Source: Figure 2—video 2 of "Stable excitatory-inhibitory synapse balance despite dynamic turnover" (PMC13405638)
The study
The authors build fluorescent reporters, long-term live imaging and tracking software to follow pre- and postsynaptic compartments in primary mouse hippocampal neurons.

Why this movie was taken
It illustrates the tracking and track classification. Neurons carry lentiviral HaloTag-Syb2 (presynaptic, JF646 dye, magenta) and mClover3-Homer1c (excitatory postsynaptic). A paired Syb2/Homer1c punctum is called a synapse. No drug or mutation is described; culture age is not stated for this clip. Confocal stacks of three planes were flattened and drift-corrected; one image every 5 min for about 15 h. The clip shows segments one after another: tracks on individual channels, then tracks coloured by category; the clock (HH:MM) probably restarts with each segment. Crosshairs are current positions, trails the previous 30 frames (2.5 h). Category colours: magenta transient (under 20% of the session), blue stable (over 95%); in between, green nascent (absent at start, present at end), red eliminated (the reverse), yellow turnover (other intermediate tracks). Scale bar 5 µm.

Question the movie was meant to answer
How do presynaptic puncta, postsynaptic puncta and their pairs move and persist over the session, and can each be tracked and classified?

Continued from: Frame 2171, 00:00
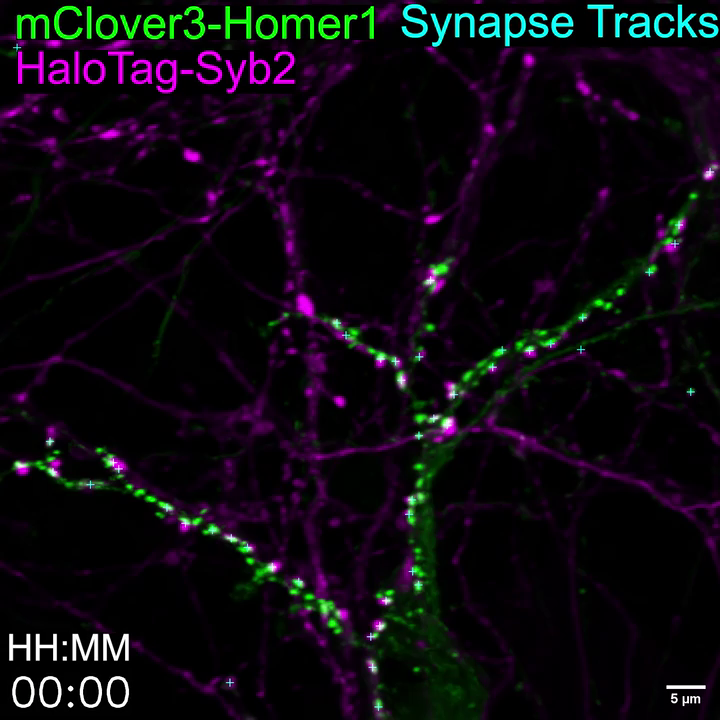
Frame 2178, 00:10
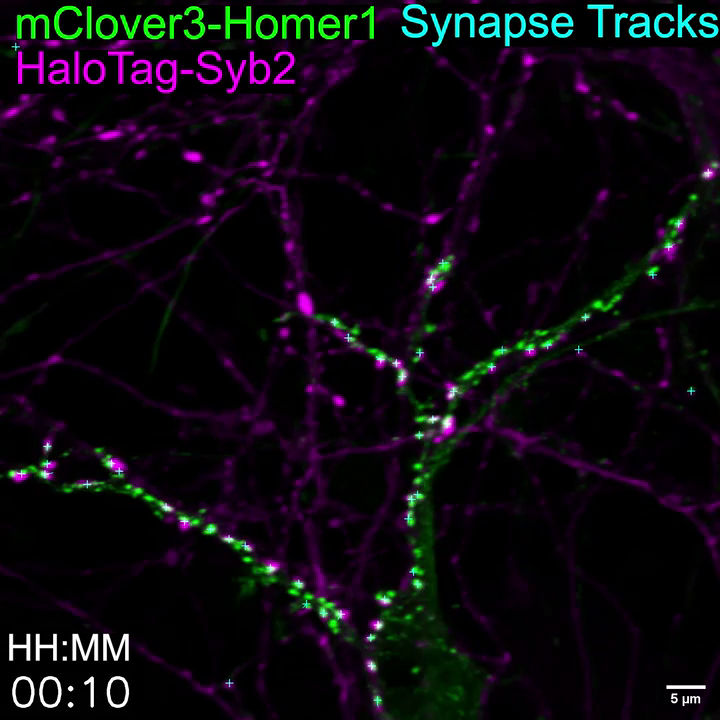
The paired synapses hold together over these ten minutes, even where the dendrite carrying them moves. At the forked left tip, Homer1c and the Syb2 beside it shift together by about 1 µm, so bouton and density probably travel as one unit, as expected if adhesion molecules bridge the cleft. Along the main dendrites, most pairs barely move.

Unpaired Syb2 is more restless. A broad patch on the axon bundle left of the fork largely disperses or moves away, while nearby beads change position. Vesicle clusters without a labelled density may be less firmly anchored here, though focus could contribute.

New marks at the left tip, on the middle fork and at the base of the main left dendrite mostly fall where both proteins already lay close together, so they probably reflect detection, not synapses built in minutes. Several marks off the bright dendrites persist, making a passing vesicle packet less likely, but not excluding chance overlap.

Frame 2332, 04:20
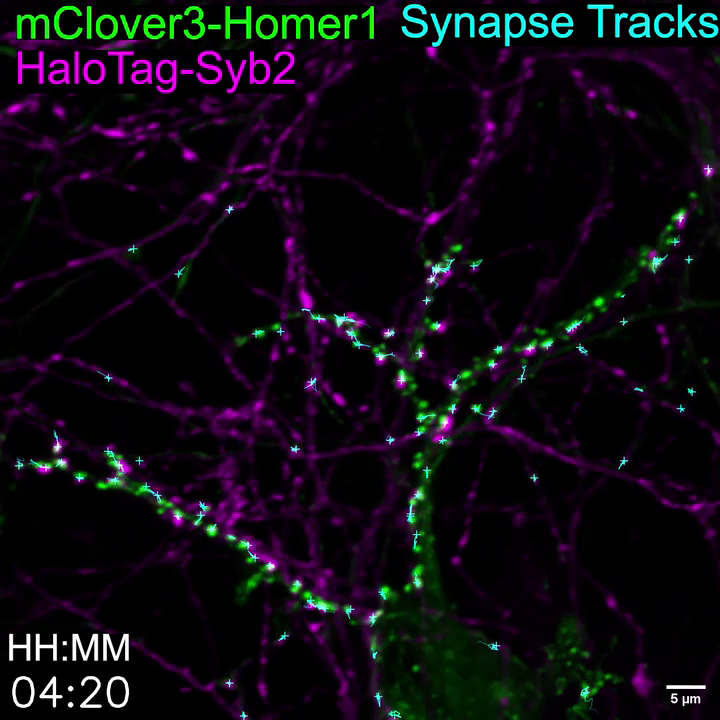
The neuron keeps many excitatory contacts on its established dendrites while carrying new scaffolds into axon territory. At the main left dendrite's forked tip, bouton and density stay together while the tip shifts by about 2 µm, supporting physical coupling across the cleft.

The left branch of the central fork begins advancing around 02:20–03:00, gaining about 5–6 µm by 04:20. Pair marks appear on the new shaft by 03:00, so young densities may meet nearby axons quickly, though closeness does not prove a working synapse.

Diffuse Syb2 spreads through the axon mesh above the main left dendrite from about 01:30 and persists, yet gains few pairs, probably from axonal branching or rearrangement. The Homer1c-rich process beside the soma also carries few, so either protein can gather without a labelled partner.

Marks increase most away from the bright dendrites, where faint Homer1c crossing detection or chance overlap is as plausible as synapse formation.

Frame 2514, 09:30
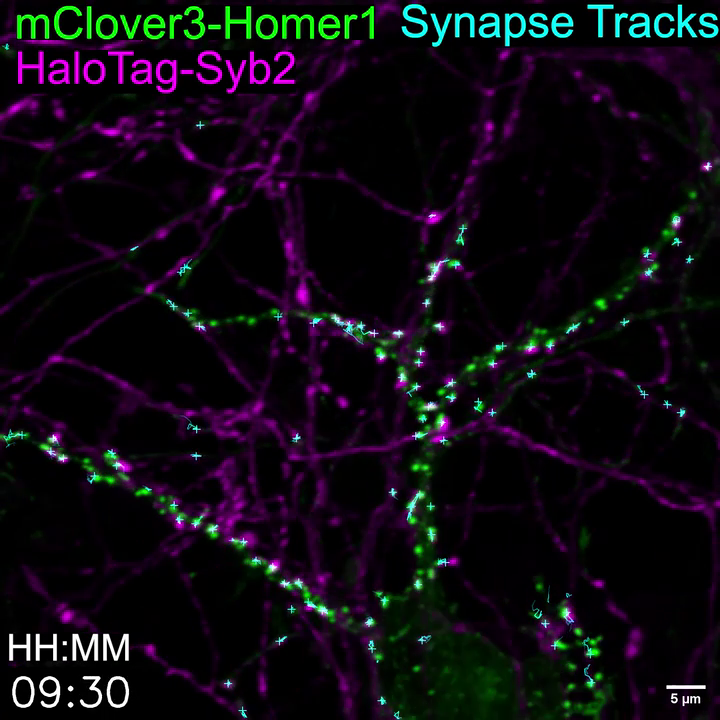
The neuron keeps its established contacts while its new scaffolds acquire partners unevenly. The large pair at the trunk's first branch point stays put, and pairs at the main left dendrite's tip ride with it as it swings roughly 3 µm.

Homer1c fills the trunk's other edge, and a few of the new scaffolds there gain pair marks. One faces an axonal Syb2 bead that has kept its place since the session's start. At about 05:30 the trunk extends a thin process toward it, and by 05:40 Homer1c collects against the bead and the pair is first marked. By 06:00 a bright scaffold sits between bead and trunk. That fits a filopodium- or spine-like protrusion reaching a waiting bouton, as proposed for synapse formation elsewhere (PMC3049770).

The left fork branch advances another 14 µm or so. By 08:40–09:30, marks cluster near its end and base, where axons cross, while much of the shaft between carries unpaired Homer1c, so local axon supply probably limits pairing.

Beside the soma, a Syb2 patch joins the Homer1c-rich process from about 05:20, and pairs with winding trails multiply. My description of it as poorly paired no longer holds, but these could be crowded overlaps rather than synapses.

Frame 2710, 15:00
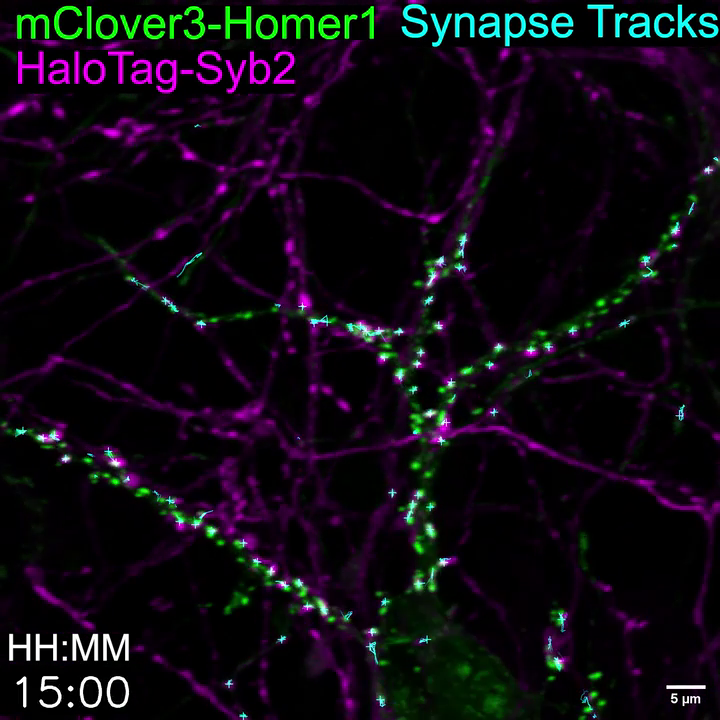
The neuron ends the session with its main contacts kept and its newest dendrite still largely unpaired. The large pair at the trunk's first branch point, those near the main left dendrite's tip and several on the right dendrite stay put, as does the lower-trunk site facing a Syb2 bead, fitting adhesion-coupled contacts.

The left fork branch advances mainly after about 13:10, with pair marks following some way behind its tip. Its last 7–9 µm carries no mark although it crosses an axon. The middle fork's faint extension also stays unmarked, although it runs along Syb2-rich axons. That weakens my view that axon supply limits pairing; sparse Homer1c on the youngest shaft is probably the nearer limit. Both ends are less than about two hours old, and marks thin out across the field in the last hour, so pairing may simply not have had time to be made or detected. The small Homer1c cluster beneath the main left dendrite likewise lacks pairs.

Beside the soma, as the process separates into two strands, Syb2 and most pairs stay with the inner one, so axon contact is uneven.

Many marks off the bright dendrites disappear, including most of the far-right ones, fitting weak detection or chance overlap, though a few persist.

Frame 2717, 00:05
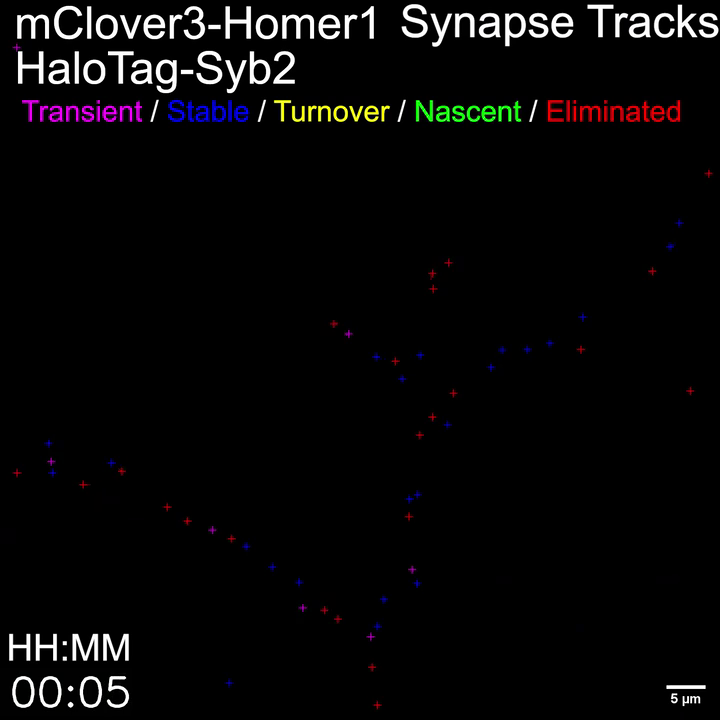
The clip returns to the session's start and sorts the labelled contacts by later fate, so no biological change happens here. Of about 53 pairs, roughly 23 are stable, 23 eliminated and 7 transient. Stable pairs are thus about as frequent as stable Homer1c sites, although a pair can be lost through either partner. That fits contacts stabilising both sides, but does not prove it.

Stable pairs line the inner right dendrite and include one at the trunk's first branch point. Others lie near the main left dendrite's swinging tip, supporting adhesion-coupled movement. One lies well off the bright dendrites and is still marked at 15:00, so it is more likely a weakly labelled contact than chance overlap.

All three outer middle-fork pairs are classed as eliminated, so my statement that the neuron keeps its main contacts was too broad. Pairs occupy that stretch at 15:00, implying local replacement or broken tracks as the branch shifted.

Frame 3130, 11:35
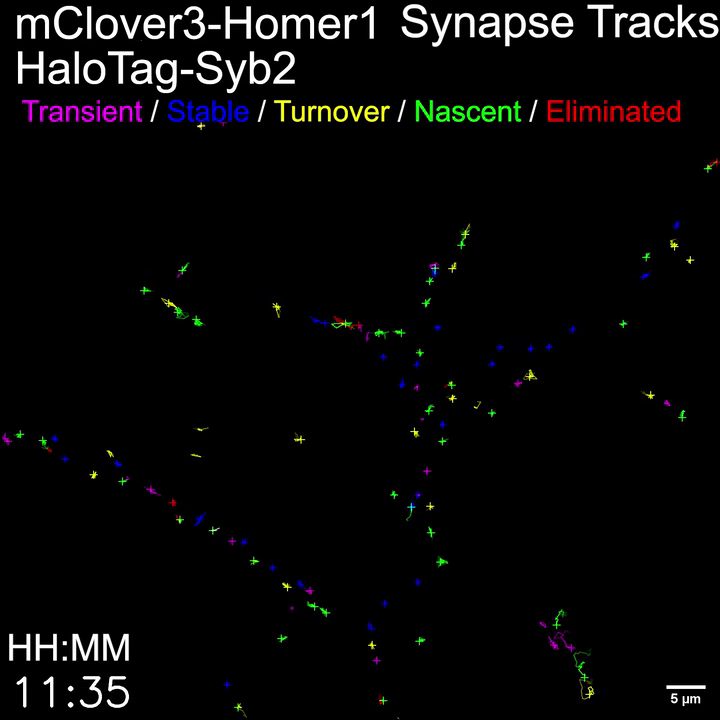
The neuron keeps a core of labelled excitatory contacts while replacing others over hours. Stable pairs hold along the inner right dendrite and at the trunk's first branch point with little drift. Eliminated pairs drop out piecemeal and have mostly gone by 09:35, while nascent ones accumulate.

On the trunk's opposite edge, nascent pairs are present by 05:45, overlapping the gain of Homer1c there. New scaffolds can therefore acquire Syb2 partners within about two hours, probably by meeting passing or waiting axons. On the outer middle fork, eliminated pairs give way to transient and turnover ones, then to nascent ones by 11:35. That favours local replacement, though crowded, wandering trails at the handover permit swapped identities.

Nascent pairs gather near the end of the left fork branch by 09:35, but one beside it was marked by 03:55, before the branch arrived, so not every mark there reflects its growth. Turnover dominates off the bright dendrites, fitting weak detection or chance overlap; winding tracks beside the soma suggest loosely anchored pairs.

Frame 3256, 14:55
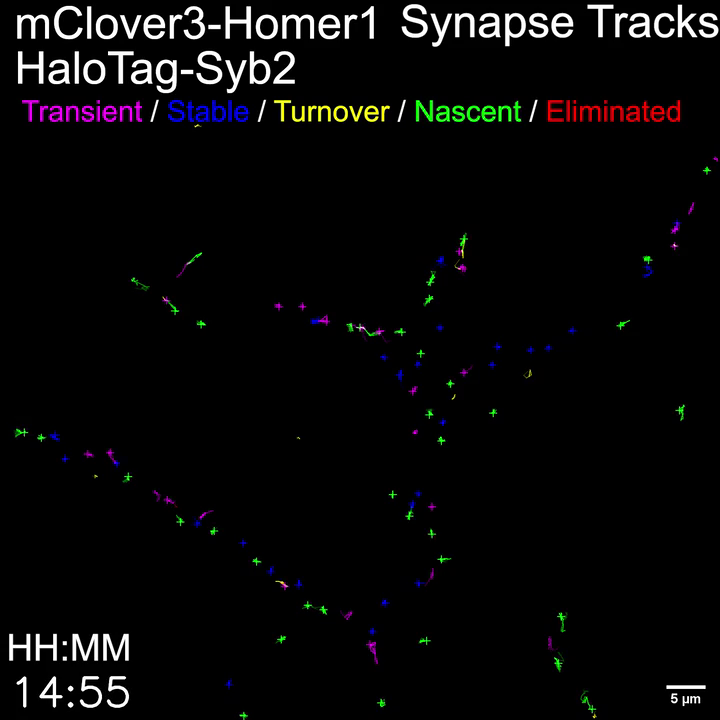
The neuron ends the session with its core contacts intact while weaker pairs keep switching on and off at the same sites. Stable pairs hold through 14:55 along the inner right dendrite, around the trunk's first branch point and on the main left dendrite. Nascent pairs on the trunk's opposite edge also persist, so contacts formed there can last for hours.

Several pairs return where another ended. On the main left dendrite, an eliminated pair is lost by about 13:15, and a transient one occupies its position by 14:25; turnover pairs on the trunk give way to transient ones similarly. Brief loss of either protein or threshold crossing probably interrupts one contact, so my earlier "local replacement" may partly be re-detection.

Midway along the left fork branch, where it crosses axons, a turnover pair lasts beyond 12:15 and a transient one returns to nearly the same place by about 13:35. That is probably one young contact flickering rather than a series of new ones. The disappearance of turnover pairs and the rise of transient ones follow largely from the category definitions. Beside the soma, mainly nascent pairs remain, some still drifting, so they outlast the strand separation without firm anchorage.

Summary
Axons gather synaptic vesicles into Syb2-marked boutons. Dendrites assemble Homer1c into excitatory postsynaptic scaffolds, and a bouton facing a scaffold marks a probable synapse. Both sides keep a durable core while exchanging other sites over about 15 h.

Several bright Syb2 clusters stayed put throughout, while smaller ones shifted along axons, appeared or faded. On the long axon, nascent and transient tracks joined the eliminated ones by about 05:35–06:45 and interleaved with the last of them by 11:35.

Homer1c scaffolds persisted with little drift along much of the trunk and right dendrite, and new ones filled the trunk's opposite edge mainly from 04:00 to 07:45. The left fork branch advanced in bursts from about 02:20, paused after 09:40 and resumed after about 13:10, gaining roughly 25–30 µm. Scaffolds filled in behind its tip, while a stable one on its older shaft stayed in place.

Pairs at the main left dendrite's tip moved with it. Stable pairs lasted to 14:55 near the first branch point and along the inner right dendrite, while others ended, formed or recurred.

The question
The movie answers partly. It shows that each population can be tracked and sorted: Syb2 at 11:35, Homer1c at 00:05, pairs at 04:20 and 14:55. Anchored sites drift little, while puncta on thin axons, growing branches and the process beside the soma wander. Of about 53 starting pairs, roughly 23 were stable, 23 eliminated and 7 transient. Starting Syb2 and Homer1c sites also split between stable and eliminated in roughly similar numbers.

Biological turnover rates are less certain. Crowding, faint signal and movement can break or swap tracks, and some lost pairs reappear in place. Tracked Syb2 puncta rise from about 215 to 400 in the first hours and fall to about 270 in the last, while Syb2 brightness changes far less, so detection near the session's ends biases the counts. The categories also depend on timing, and co-localisation does not prove transmission.

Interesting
1. Homer1c may precede labelled Syb2 on new dendrite: the left fork branch's last 7–9 µm lacked pair marks at 15:00 despite crossing an axon. Confidence is low, because this shaft was under about two hours old, marks were thinning everywhere, and unlabelled boutons are possible. Longer imaging, then staining for endogenous presynaptic and postsynaptic proteins, would test it.

2. The trunk gained scaffolds along one edge, and one formed where a thin process left the trunk at about 05:30 and met a Syb2 bead present since 00:00; Homer1c gathered there and the pair was marked by 05:40. A waiting bouton may thus capture a dendritic protrusion and seed a scaffold. Confidence is high for the order of events, moderate for contact by a protrusion and low for induction by the bouton. Faster imaging with a dendrite fill, plus blocking adhesion molecules such as neurexin–neuroligin, could test this.

3. Some pairs vanish and return at the same place, as on the main left dendrite at 13:15–14:25 and midway along the left fork branch. One contact may be fluctuating in vesicle or scaffold content, but threshold crossing is as plausible. Confidence is low. Measuring both intensities through each gap, with deeper stacks and release or calcium reporters, would separate these.

